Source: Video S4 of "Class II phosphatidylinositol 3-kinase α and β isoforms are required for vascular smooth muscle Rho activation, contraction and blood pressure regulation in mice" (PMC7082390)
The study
The authors use knockout mice and siRNA-treated cultured cells to test what two related lipid kinases, PI3K-C2α and PI3K-C2β, do in vascular smooth muscle contraction, its signalling and blood pressure.

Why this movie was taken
It is one of a set of four with the same protocol (control siRNA, C2α siRNA, C2β siRNA, and both). This one shows cultured human aortic smooth muscle cells given both C2α and C2β siRNAs. Cells are loaded with Fluo-8 (grey, brighter when intracellular free calcium rises); the dye also shows the cell outline, and the authors use the change in planar cell area as their measure of contraction. Ionomycin, a calcium ionophore (0.3 µM), is added at 1 min. Single panel, confocal, 37 °C, one frame every 10 s; the printed clock (h:min:s) runs from about 2 s to 11 min 2 s. No scale is given.

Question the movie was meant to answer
In cells treated with both siRNAs, do calcium signal and cell area change after ionomycin, and if so when and by how much?

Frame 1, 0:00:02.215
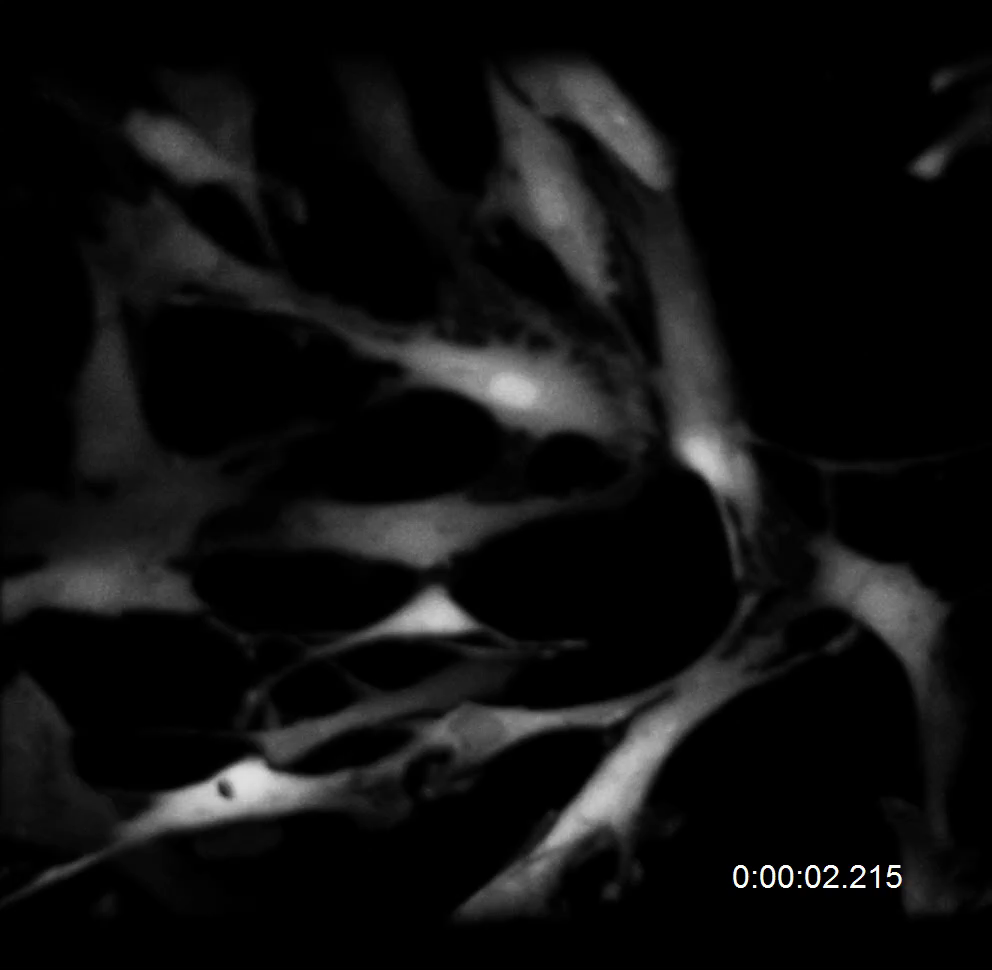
These are human aortic smooth muscle cells, spread and attached to the dish, some touching neighbours through tapering processes. In smooth muscle generally, a rise in cytosolic calcium activates calmodulin and myosin light-chain kinase; the phosphorylated myosin then pulls on actin, and a cell that can overcome its adhesions shortens. Myosin phosphatase opposes this, and Rho and Rho-kinase restrain the phosphatase, so force depends on both arms. Earlier work places PI3K-C2α upstream of calcium-dependent Rho activation. Here both C2α and C2β have been targeted by siRNA, though the frame cannot show how completely. Ionomycin will carry calcium across membranes without needing receptors or voltage-gated channels, so the test is whether a calcium rise can still drive contraction.

About a minute before the drug, the cells are in their baseline state: elongated or broadly spread, with long thin extensions still stretched across cell-free gaps, and no cell looks rounded up. Fluo-8 signal is moderate in most cells but bright in a few compact bodies, such as the small triangular cell. Because the dye is single-wavelength, those differences may reflect cell thickness or loading as much as resting calcium, so each cell must serve as its own reference. One frame cannot exclude spontaneous calcium activity or existing tone.

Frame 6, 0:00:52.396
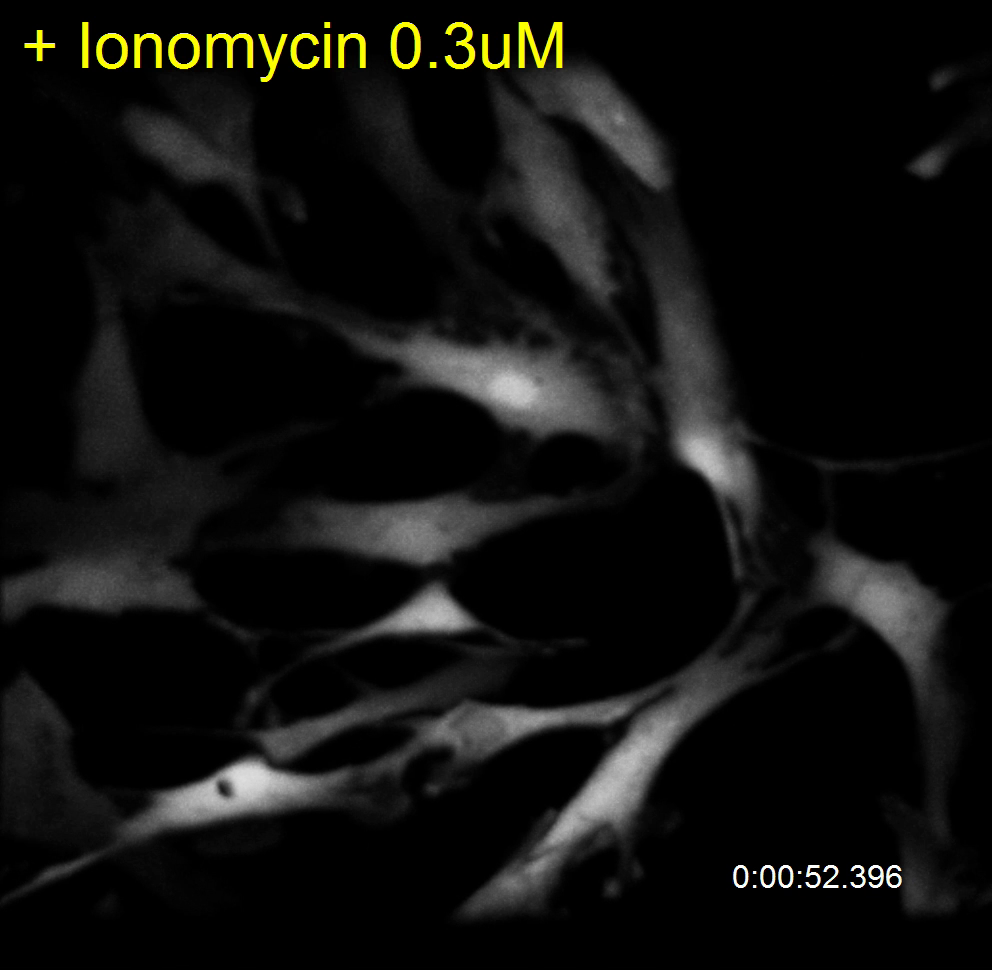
The cells stay at rest through the pre-drug baseline. No cell shows a sudden Fluo-8 rise or a travelling wave, and cell borders, thin processes and the gaps between cells keep their shape. At ten-second sampling this argues against large, sustained spontaneous calcium activity, though briefer events could be missed. Any existing tone is therefore steady and balanced by adhesion, giving a stable reference for cell area.

Fluo-8 fades slowly in many cells, by over a quarter in the upper left group and by about a tenth or less in the compact bright bodies, but a few nuclear regions, such as that of the lower spindle cell, brighten by about a tenth. Bleaching cannot raise a signal, so a slight focus drift probably contributes, and small changes in resting calcium cannot be ruled out with a single-wavelength dye. In that lower spindle cell the nucleus is darker than the cytoplasm of its neck, a useful reference for what comes next.

The ionomycin label is now on, yet neither calcium signal nor area has responded, so the ionophore has probably not yet reached the cells or carried in enough calcium to detect.

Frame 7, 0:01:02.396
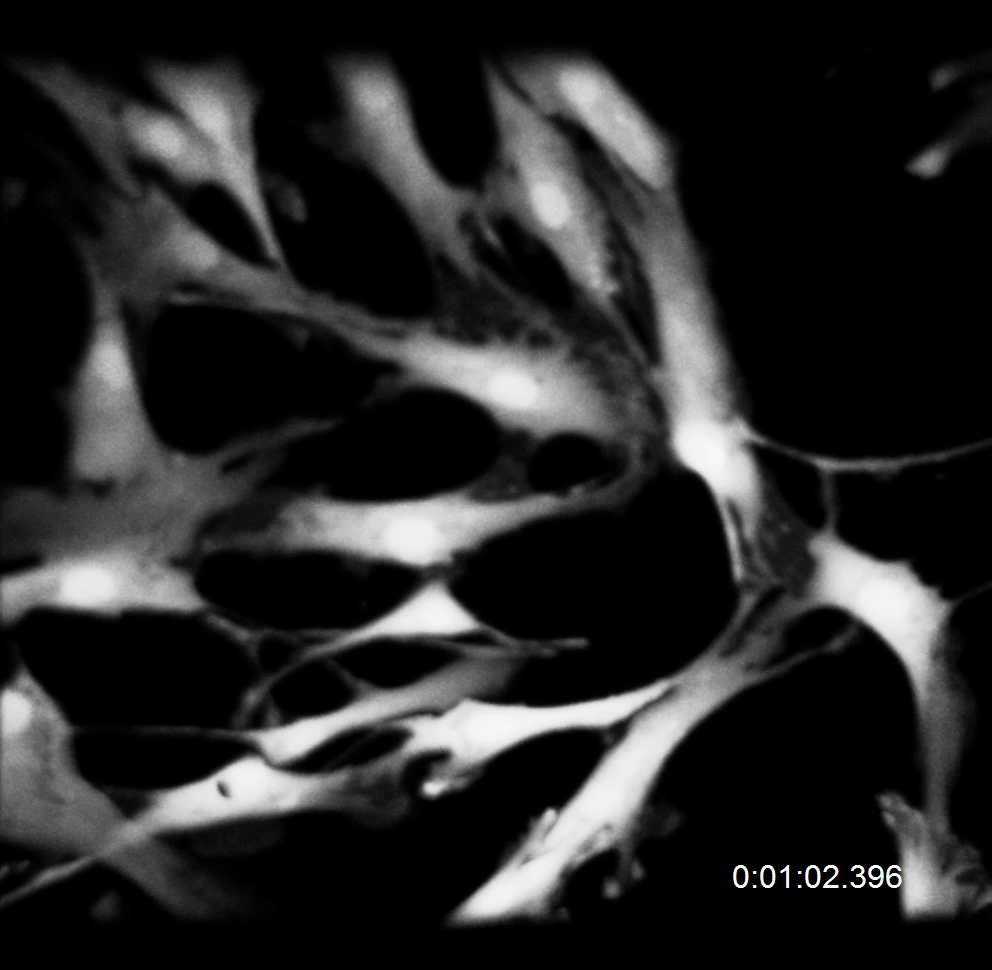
Cytosolic calcium has now risen in nearly every cell within one ten-second interval. Fluo-8 jumps even in the thin, spread cells that had been fading. Because isolated and touching cells brighten together, the ionophore probably reached them all through the bath rather than a wave passing from cell to cell. Ionomycin likely empties the sarcoplasmic reticulum as well as admitting external calcium, and the movie cannot separate these sources. Oval nuclear regions stand out, consistent with calcium spreading through nuclear pores, though dye behaviour and cell thickness there also contribute. The brightest cells are near saturation, so their rise may be underestimated.

Knockdown of both kinases, however complete, has therefore not prevented the calcium rise. The cells have not contracted: their borders, gaps and bridging processes keep their positions. Faint sheets and processes newly visible are probably existing cell parts lit by the dye, not spreading. Shortening can lag behind calcium, so it is too early to call contraction impaired.

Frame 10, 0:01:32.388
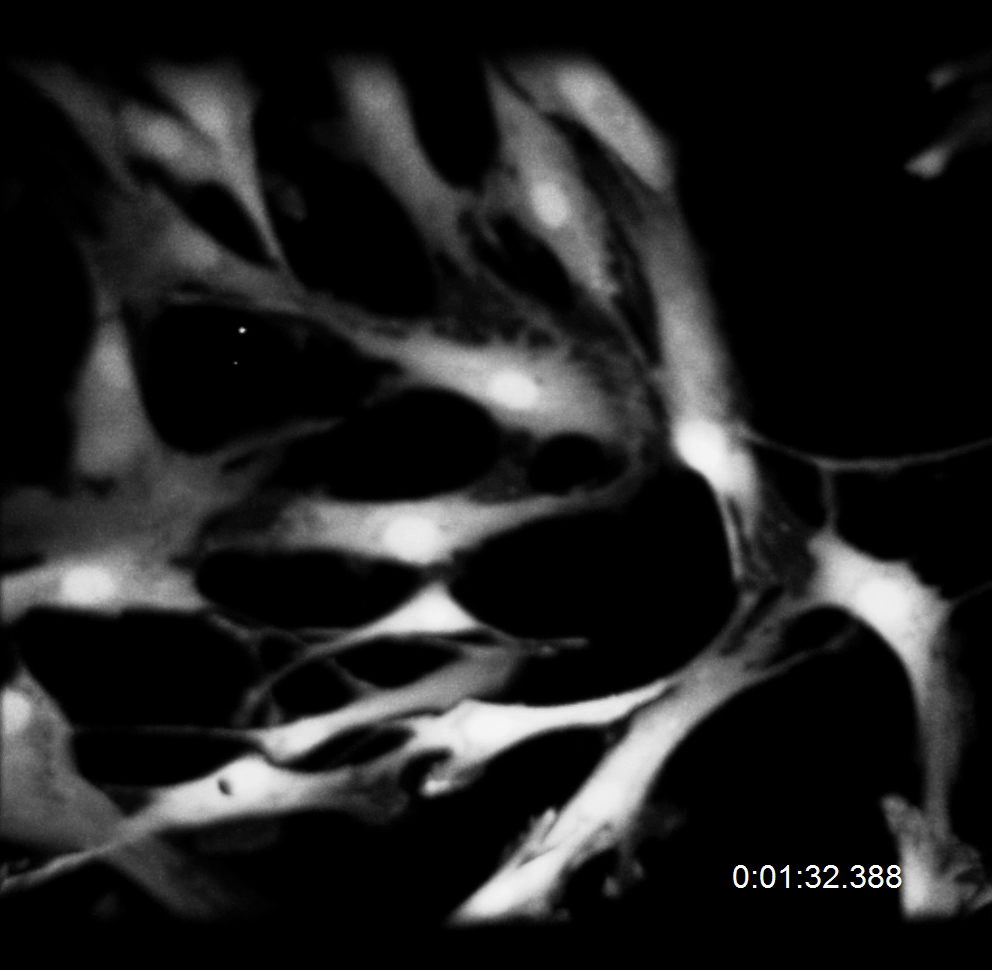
The cells are past the calcium peak and have begun to bring the signal down, still without shortening of their bodies. Fluo-8 declines step by step over these 30 s in most spread cells, clearly along the long strap-like cell and in the upper-left group. Calcium pumps and exchangers in the plasma membrane, along with reuptake into stores, are probably catching up with the ionophore leak as any store-release component runs down. Bleaching may add to the fall, so its size cannot be read as calcium removal alone. The compact bright cells lose little, but near saturation a modest drop would be hidden.

The first mechanical change is a local one. In the last ten seconds the long tail of the bright lower-left cell swings sideways at its far end, near the edge of the field, while its base and the cell body stay put. A distal attachment has probably slipped, letting a tail already under tension straighten, although a pull from a neighbour outside the field would look similar. Elsewhere, borders, bridging processes and gaps keep their positions, so about half a minute of raised calcium has not produced whole-cell shortening. That fits weak myosin activation or unrestrained myosin phosphatase, but slow force development or firm adhesion could look the same.

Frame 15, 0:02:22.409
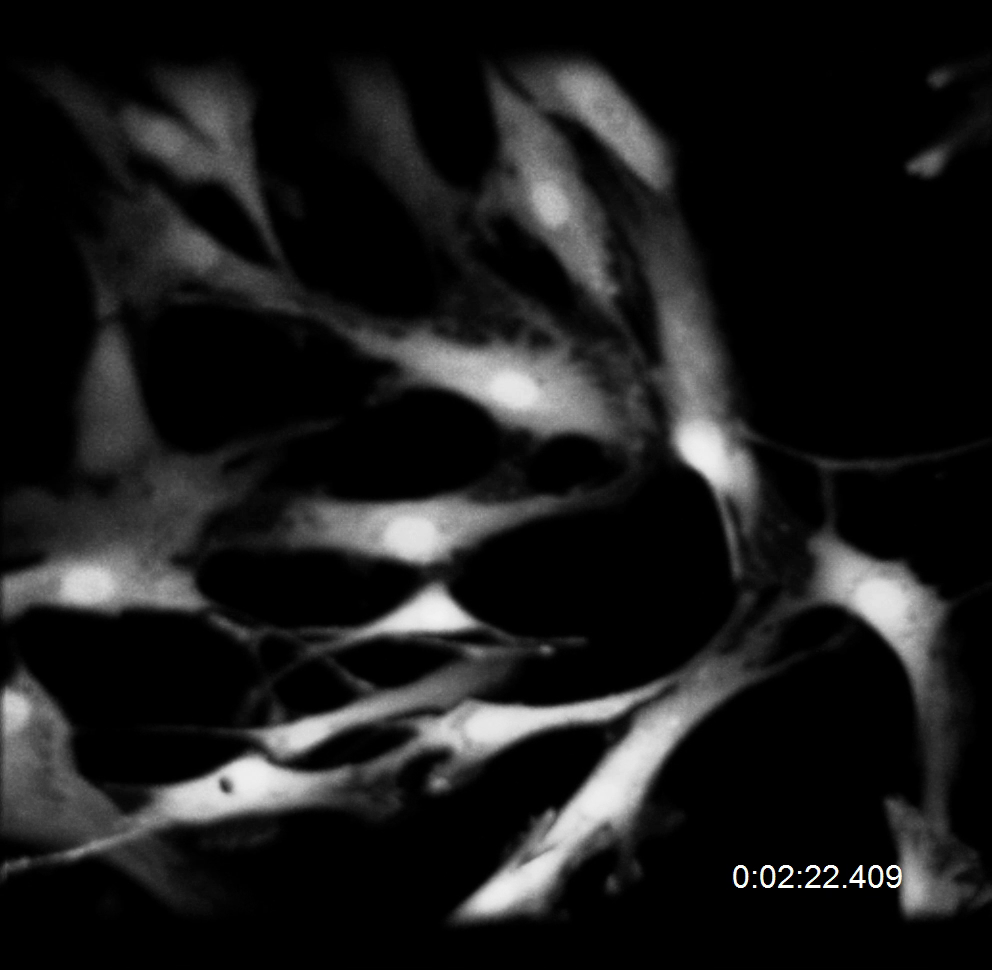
The cells keep lowering their Fluo-8 signal without shortening, now about 80 s after the calcium rise, and each does so at its own pace. The broad cell at the top loses over half of its signal in this interval and the tapered cell at the left about a third, while nuclear regions, the triangular cell and the bright lower-left cell barely dim. Uniform bleaching would dim neighbours alike, and the lower-left cell's paler, unsaturated flank also holds steady, so the thin cells are probably clearing calcium faster; they have more membrane per volume for pumps and exchangers. A focus shift could still exaggerate the contrast. More than half of the cell area has now lost at least half of its rise, so the high-calcium phase is short.

The tail of the lower-left cell finishes its swing early in the interval and then lies straighter, its outer end becoming uneven and beaded. This supports a slipped attachment rather than shortening, because the cell body keeps its outline. Other borders, gaps and bridging processes stay essentially in place, and dimming of faint edges should not be counted as area loss. Calcium is thus leaving its early high phase without visible contraction. Weak Rho-dependent restraint of myosin phosphatase could explain this, but the movie does not measure myosin phosphorylation, and delayed shortening remains possible.

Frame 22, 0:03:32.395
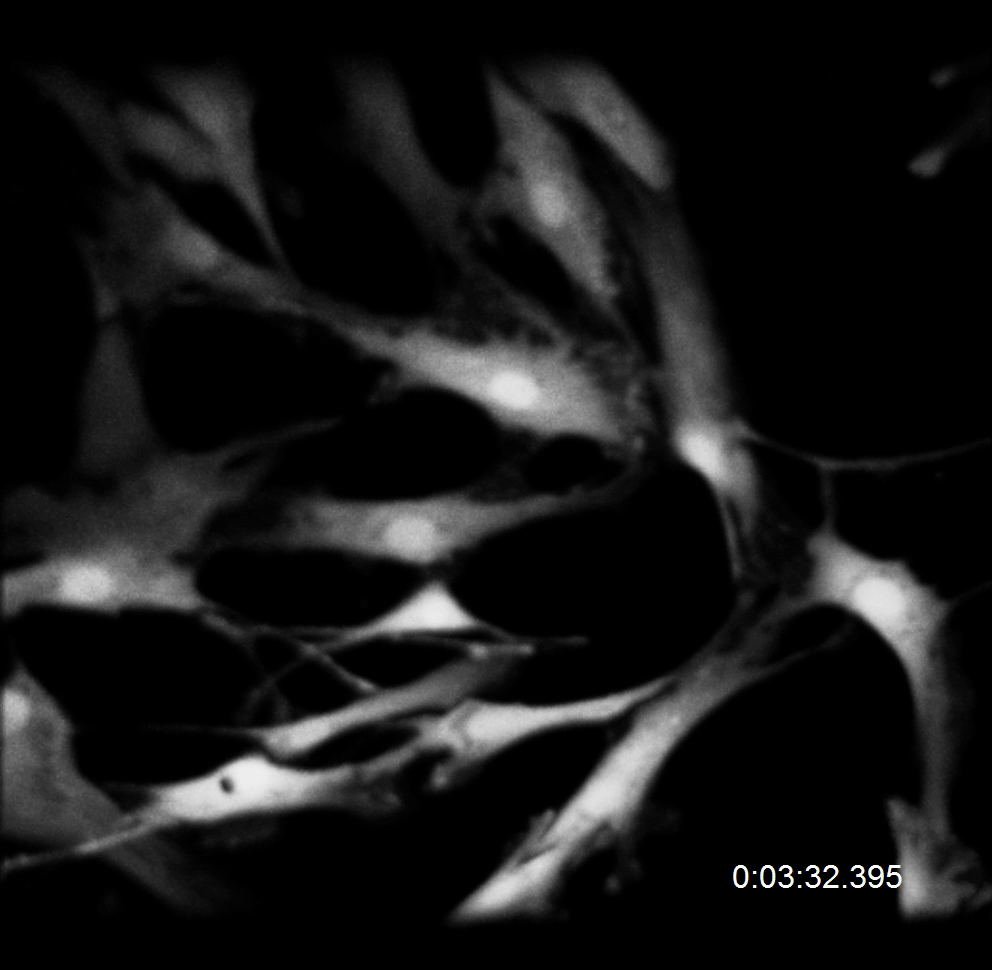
The cells are still holding their body shape two and a half minutes after the calcium rise, and they are ending their calcium signals one after another. The upper-left cells and the tapered cell at the left fall to about their pre-drug Fluo-8 level in this interval, while the nuclear regions of the left and lower spindle cells stay well above theirs and the bright lower-left cell does not dim at all. Such staggered timing, with no oscillation, points to each cell's own balance of ionophore leak and pumping, since bleaching should act on all of them together. It adds an uncertain downward slope, so a return to the pre-drug level may be somewhat overstated.

Cell bodies and the gaps between them show no clear area change. The directional movements are small and local: a bead on a thin process beside the triangular cell creeps back toward the cell body while a neighbouring process keeps its tip, and the lower end of a thin strand below that cell begins to swell. These are probably local retraction and redistribution of cytoplasm, not whole-cell contraction. A merely slow start to shortening is becoming less likely, and calcium is already low again in many cells.

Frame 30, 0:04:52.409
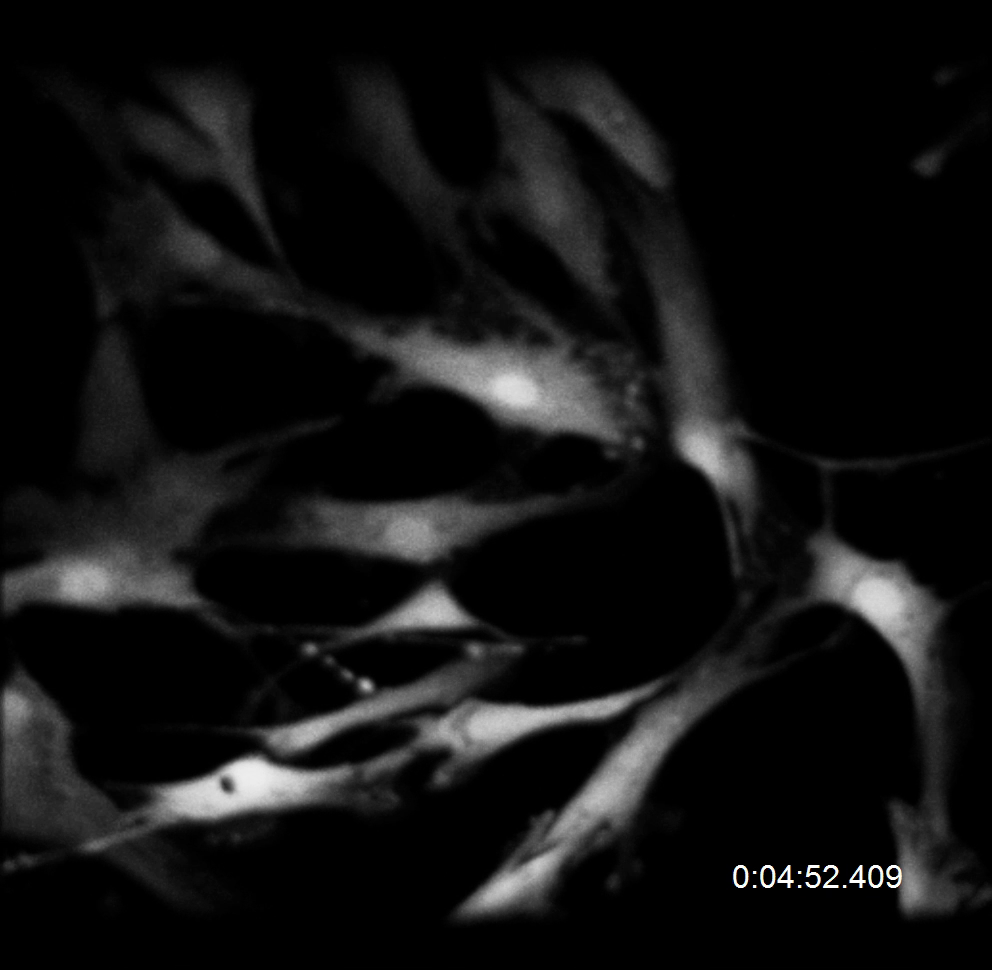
The cells still do not contract, almost four minutes after the calcium rise, but one of their thin processes is breaking up into beads. The fine strand below the triangular cell starts the interval smooth apart from a swelling at its lower end; a second swelling forms at its upper end, and then its cytoplasm gathers into a row of bright beads with dim necks while the ends stay in place. Such pearling occurs in other cells when the cytoskeleton weakens and membrane tension squeezes a thin tube. Raised calcium could have started this through actin severing, microtubule loss or calpain, but this is a guess. The outer part of the lower-left cell's tail also dims faster than its base, as if its cytoplasm were thinning.

Cell bodies keep their borders and gaps, so this is local remodelling, not a loss of area by shortening. Calcium signals continue to end cell by cell: the elongated upper cell now drops from well above its pre-drug Fluo-8 level to below it, and its nuclear region nearly loses its contrast, while the lower-left cell's signal holds. Calcium removal is the likeliest cause of so selective a fall, though dye loss from that cell would look the same.

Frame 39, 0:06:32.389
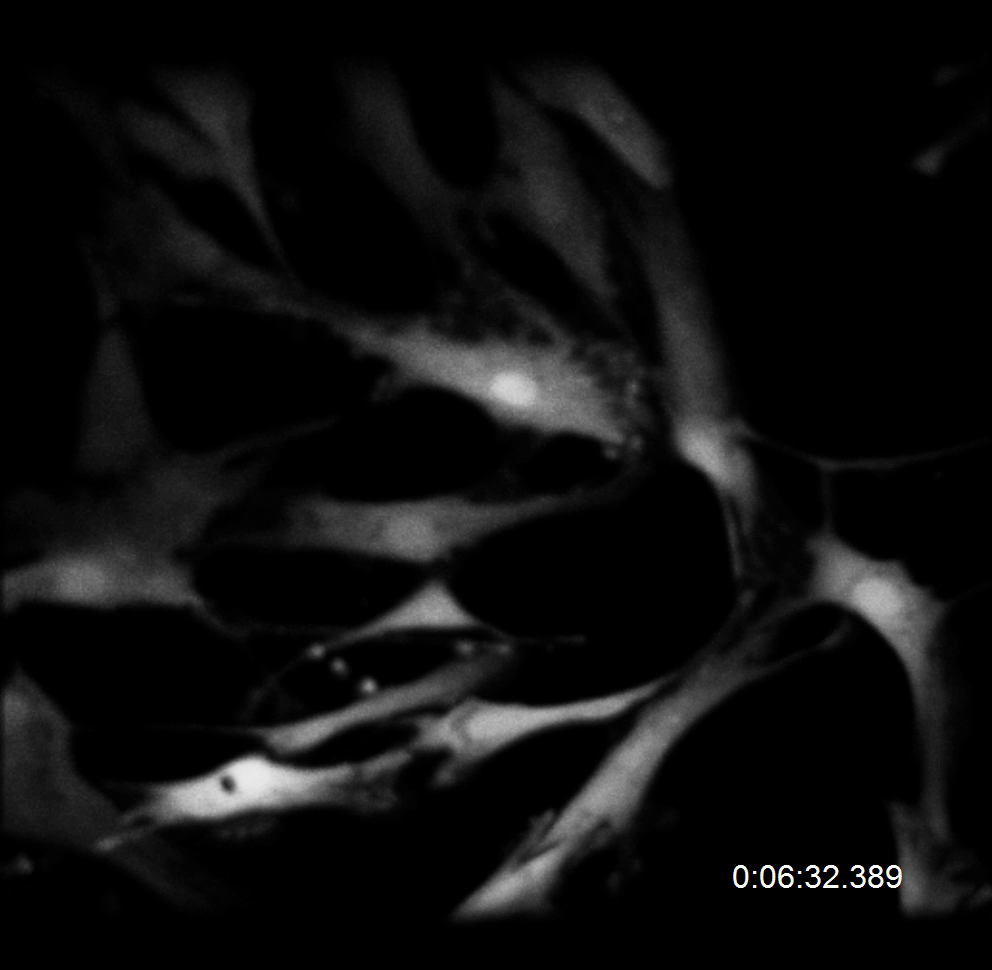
The cell bodies still do not shorten, five and a half minutes after the calcium rise, but their finest processes keep remodelling. The beaded strand below the triangular cell coarsens: its two small middle swellings draw together and fuse into one larger bead, which in the last ten seconds slides up the strand toward the upper end bead, while the lower end bead stays put. Fusion and sliding suggest the beads were still joined by a thin membrane tube, with tension and pressure differences probably moving cytoplasm along it.

The bright lower-left cell loses its long tail in the same way. The tail's outer part starts out dim but continuous, then a dark gap opens, leaving a shortened stump and faint isolated beads that disappear in turn. The stump begins to draw toward the cell body once the gap has opened. The tail has probably severed, although a connecting thread may be too dim to see. Calcium-driven cytoskeletal weakening remains a guess.

Fluo-8 keeps fading in most cells, with no second calcium rise, and much of the cell area is back near its pre-drug level; the lower-left cell's body keeps most of its signal. Main borders and gaps hold, so these small losses at processes are not evidence of whole-cell contraction.

